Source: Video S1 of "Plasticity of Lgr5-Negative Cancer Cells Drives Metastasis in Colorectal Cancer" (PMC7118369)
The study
The authors use mouse colorectal cancer organoids (APC, KRAS G12D and TP53 mutant) transplanted into immunodeficient NSG mice, and compare Lgr5+ cancer stem cells with Lgr5− cancer cells in the steps of metastasis.

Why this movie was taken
It is part of the intravital imaging of primary tumors. Organoid cells were injected under the skin of the flank; the tumor was surgically exposed in the anaesthetised mouse and imaged by two-photon microscopy, one image per hour. All tumor cells express Confetti-RFP (red); Lgr5+ cells also express eGFP (green). Collagen I was recorded by second harmonic generation (probably the faint blue; the caption does not say). Stroma is not labelled. A dashed line marks the followed cell, and a solid white line its track. Single panel; clock in hours; caption gives 4 h; scale bar 50 µm. The clock reads 0 h in both the first and last usable frames, so the sequence may repeat. Unsure: the caption calls the followed cell Lgr5+, but the figure legend assigns this region to Lgr5− cells, and the outlined cell does not look green at 0 h.

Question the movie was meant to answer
Does the outlined tumor cell change position over the hours of imaging, and if so how and where?

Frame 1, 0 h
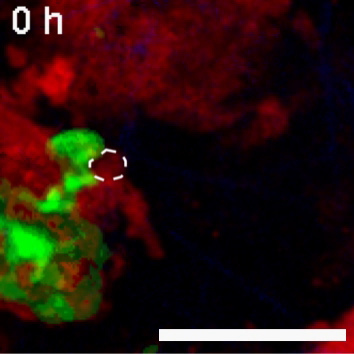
The tumor has grown under the skin from colorectal cancer organoids, and its cells share the same driver mutations but not the same state. APC loss keeps Wnt signalling high and KRAS G12D drives growth signalling, yet only some cells express the stem cell marker Lgr5. In intestinal epithelium, Lgr5+ cells self-renew and produce Lgr5− descendants; colorectal tumors often keep a version of this hierarchy. Metastasis begins when a cell loosens its contacts, leaves the epithelium and moves through stroma, and hourly imaging asks whether the outlined cell does this.

At 0 h the tumor is a patchwork: a compact, gland-like cluster mixes eGFP-bright, eGFP-dim and RFP-only cells, and a chain of Lgr5+ cells extends from it toward the outlined cell. That cell, about 10 µm across and roundish as outlined, sits at the tumor–stroma border, touching or nearly touching Lgr5+ neighbours. It carries weak RFP and no clear eGFP, so it looks Lgr5− here, despite the caption. Just beside it, an elongated RFP-only strand projects into the stroma, possibly an invasive protrusion. The dark region beyond is probably unlabelled stroma rather than empty space. Faint second harmonic signal, probably collagen I, shows a band along the tumor front and, starting close to the outlined cell, a thin fibre running outward through the stroma, with another farther along the border. Such a fibre could serve as a track, but a single frame cannot yet show whether the cell is motile.

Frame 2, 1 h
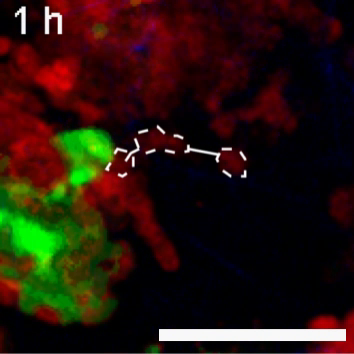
RFP-only material now extends from the tumor border into what was dark stroma, as expected if a cell or cells are leaving the epithelium. Three outlines, joined by track segments, each enclose weak RFP: a small body still beside the Lgr5+ chain, a stretched one about 14 µm long, and a rounded one centred about 33 µm from the 0 h position. Because all three hold signal in one image, this could be several cells moving in a line, or one cell whose earlier positions were also outlined over other RFP material. If the farthest body is the followed cell, it covered roughly 33 µm in an hour, a plausible speed for a fast invading cell, with actomyosin probably driving elongation and squeezing. One hourly step cannot prove that identity, and a focus shift could also reveal dim cells.

The three bodies are strung out alongside the thin collagen fibre that starts near the 0 h position, each centred within about 3–5 µm of it. Streaming tumor cells in mammary tumors use thin collagen fibres as tracks (PMC8234170), so contact guidance is a reasonable guess here.

None of the outlined bodies shows clear eGFP, supporting an Lgr5− state. The Lgr5+ neighbours shift only a few micrometres and stay attached. The RFP-only strand persists, its tip about 5 µm farther out, some of which is shared tissue shift.

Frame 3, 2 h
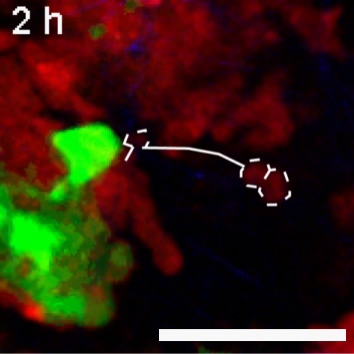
RFP+ cells without clear eGFP appear to be moving away from the tumor one behind another along a shared path. Two rounded bodies now touch farther out in the stroma. The simplest reading is that the leader advanced about 13 µm while the stretched cell covered about 26 µm, rounded up and caught it. The pair covers about 69 µm², twice the lone leader's 31 µm² at 1 h, which favours a second cell joining over division of the leader. Some doubt remains, because RFP signal persists where the stretched cell lay, now continuous with the RFP-rich tissue above. The third body, very faint, is about 7 µm from its earlier place, around the edge of its Lgr5+ neighbour.

The pair has also come closer to the collagen fibre, with centres about 1–3 µm from it, as expected if they use it as a track. Streaming on thin fibres is known in mammary tumors (PMC8234170); a path softened by the leader or a shared chemical cue is also possible.

The large Lgr5+ cell at the border stays attached, but its eGFP-bright area grows by about half and eGFP brightens in the cluster too. A depth or detection change is likelier than several cells raising Lgr5 expression together, and it could also explain the fuller RFP-rich tissue. The RFP-only strand barely advances, so general drift cannot explain the movement of the pair.

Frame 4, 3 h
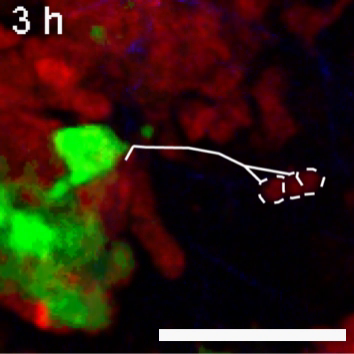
The leading RFP+ cells creep onward as a compact chain in the stroma: the front is about 10 µm farther out and the rear body has advanced about 4–5 µm, so both have slowed. Three outlines now divide the group where at 2 h there were two. It need not have gained a cell: its RFP area is about 66 µm², against about 69 µm² for the pair at 2 h. The two front outlines may therefore be one cell stretching forward, or one that has divided, rather than the faint third body arriving after a run of nearly 40 µm in an hour. That body's place beside the large Lgr5+ cell is no longer outlined but still holds weak RFP, so it may have stayed behind.

The rear body lies on the line of the collagen fibre, while the front one is about 5 µm to its side, where the fibre is also fainter. Reduced guidance or stiffer resistance ahead could explain the slowing, but both are guesses.

The invaders still show no clear eGFP. The large Lgr5+ cell stays put, with only a slight point. A new eGFP+ spot about 3 µm wide lies beside it, only a few micrometres from where the faint third body was, and is probably a fragment or part of a cell entering focus. The RFP-only strand barely moves; gaps opening in the RFP+ tissue above may reflect depth.

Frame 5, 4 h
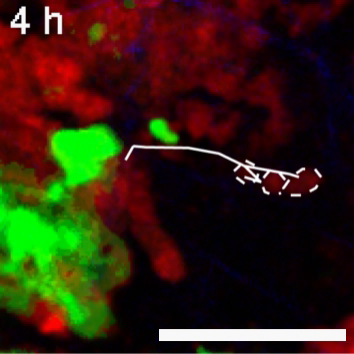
The invading RFP+ cells have stalled: the leader stays within about 1 µm of its 3 h place, after hourly steps of roughly 33, 13 and 10 µm. It sits about 54 µm from the 0 h cell, so cells appear to have left the tumor border, but advance has faded. The rear body of the 3 h group has also shifted only about 2 µm. The front is now outlined as one elongated body about 9 µm long, filling the place that two outlines divided at 3 h, so those were more likely one stretched cell than two.

A small, very faint body is newly visible about 8 µm behind the rear cell, where there was almost no RFP at 3 h. It could be a late follower, a fragment, or a cell grazing the focal plane; since the rear cell has not moved back, the chain has not simply loosened. All of these bodies still lie within about 5 µm of the collagen fibre, which is weaker in this outer part. A lost track, denser matrix or a missing cue could each have stopped them; the signal cannot say which. None shows clear eGFP.

The eGFP+ spot near the large Lgr5+ cell has become a bright body about 8 µm long, possibly an Lgr5+ cell moving or entering focus, so Lgr5+ cells may not all be stationary. eGFP brightens again across the cluster, which favours a depth change. The RFP-only strand has barely changed.

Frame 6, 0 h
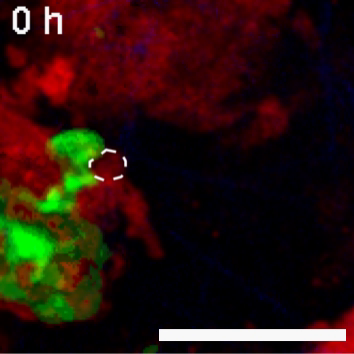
The tumor has not pulled its invaders back: the clock has returned to 0 h and the original arrangement reappears, so the recording is repeating. The useful comparison is start against end. At 0 h a single RFP+ cell without clear eGFP sits against the Lgr5+ chain, and the stroma where the group later stalls holds no comparable body. By 4 h the leader is about 54 µm away, while the main collagen fibres shift by about 2 µm or less, so active migration is more likely than whole-field drift. The thin fibre beside the cells' later route is already present in this first image, so the invaders did not lay it down on their way out.

The compact cluster's edge lies about 3–4 µm farther out at 4 h and the RFP-only strand's tip about 8 µm, most of it gained in the first hour. Part of the strand's advance is therefore shared tissue movement, and the rest may be slow extension or more of it coming into focus. eGFP is brighter across several Lgr5+ cells at 4 h, more likely from depth or detection than from rising Lgr5 expression. Only one outlined start is shown for several later bodies, so division or cells entering focus remain possible.

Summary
This colorectal tumor mixes Lgr5+ and Lgr5− cells that share the same driver mutations, and RFP+ cells without clear eGFP appear to leave its border. At 0 h one such cell sits against a chain of Lgr5+ cells, near the start of a thin collagen fibre that runs out through the stroma. By 1 h three outlined RFP+ bodies are strung beside this fibre, the farthest about 33 µm from the starting point. At 2 h two touch farther out while a faint third lags at the border. At 3 h the group has crept forward and carries three outlines, but its RFP area has not grown, so it may still be two cells. By 4 h the leader has stalled about 54 µm from the start, with a second cell just behind and a small faint body farther back. Actomyosin contraction and adhesion to matrix probably drive this movement, but neither is visible.

Most Lgr5+ cells stay attached, although an eGFP+ body appears nearby at 3–4 h. Collagen fibres move about 2 µm or less, so whole-field drift cannot explain the leader's displacement. eGFP brightens in steps at 2 h and 4 h, which suggests that depth or detection changed during the recording. The repeat of 0 h adds no later time point.

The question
The outlined cell probably does change position: it leaves the tumor border and enters stroma, ending about 54 µm away, with most of the advance before 1 h and little after 3 h. The movie answers this only partly. The 0 h, 1 h and 4 h frames show the displacement best, but one outlined start becomes three outlined bodies, so hourly images cannot establish which is the original cell. Other recordings of the same study also follow one outlined start to several bodies, so the track probably describes a group. A second cell joining the leader fits the doubling of RFP area between 1 and 2 h better than division; division and cells entering focus remain possible. The outlined bodies show no clear eGFP at any time, which fits the legend's Lgr5− assignment better than the caption's Lgr5+. Patient-derived colorectal organoids point the same way: their LGR5− cells move faster than LGR5+ ones (PMC11026456).

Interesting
1. The invaders may be guided by a collagen fibre. The fibre is present at 0 h, and the outlined bodies stay within about 5 µm of it from 1 to 4 h. Streaming cells in mammary tumors use such thin fibres (PMC8234170). Confidence is moderate for a shared route and low for guidance, since this is one fibre in one plane and the cells do not sit exactly on it. Imaging every few minutes in 3D with a nuclear marker and stronger second harmonic signal would test contact and separate streaming from division; cutting the fibre ahead of a cell would test guidance.

2. An Lgr5+ cell may also be leaving. The eGFP+ spot about 3 µm wide at 3 h is an elongated body about 8 µm long at 4 h, close to the path's start. It could be a migrating cell, a cell rising into focus or a fragment, and the general eGFP brightening at 4 h makes a depth change plausible. Confidence is low; deeper z-stacks and a nuclear marker would decide.

3. Invasion may pause where the track weakens. The leader barely moves from 3 to 4 h, in stroma where the fibre signal is fainter; denser matrix, a lost cue or a brief rest could also explain it. The pause is fairly clear, its cause unknown. Longer imaging with vessel and macrophage labels, and protease inhibition, could distinguish these.

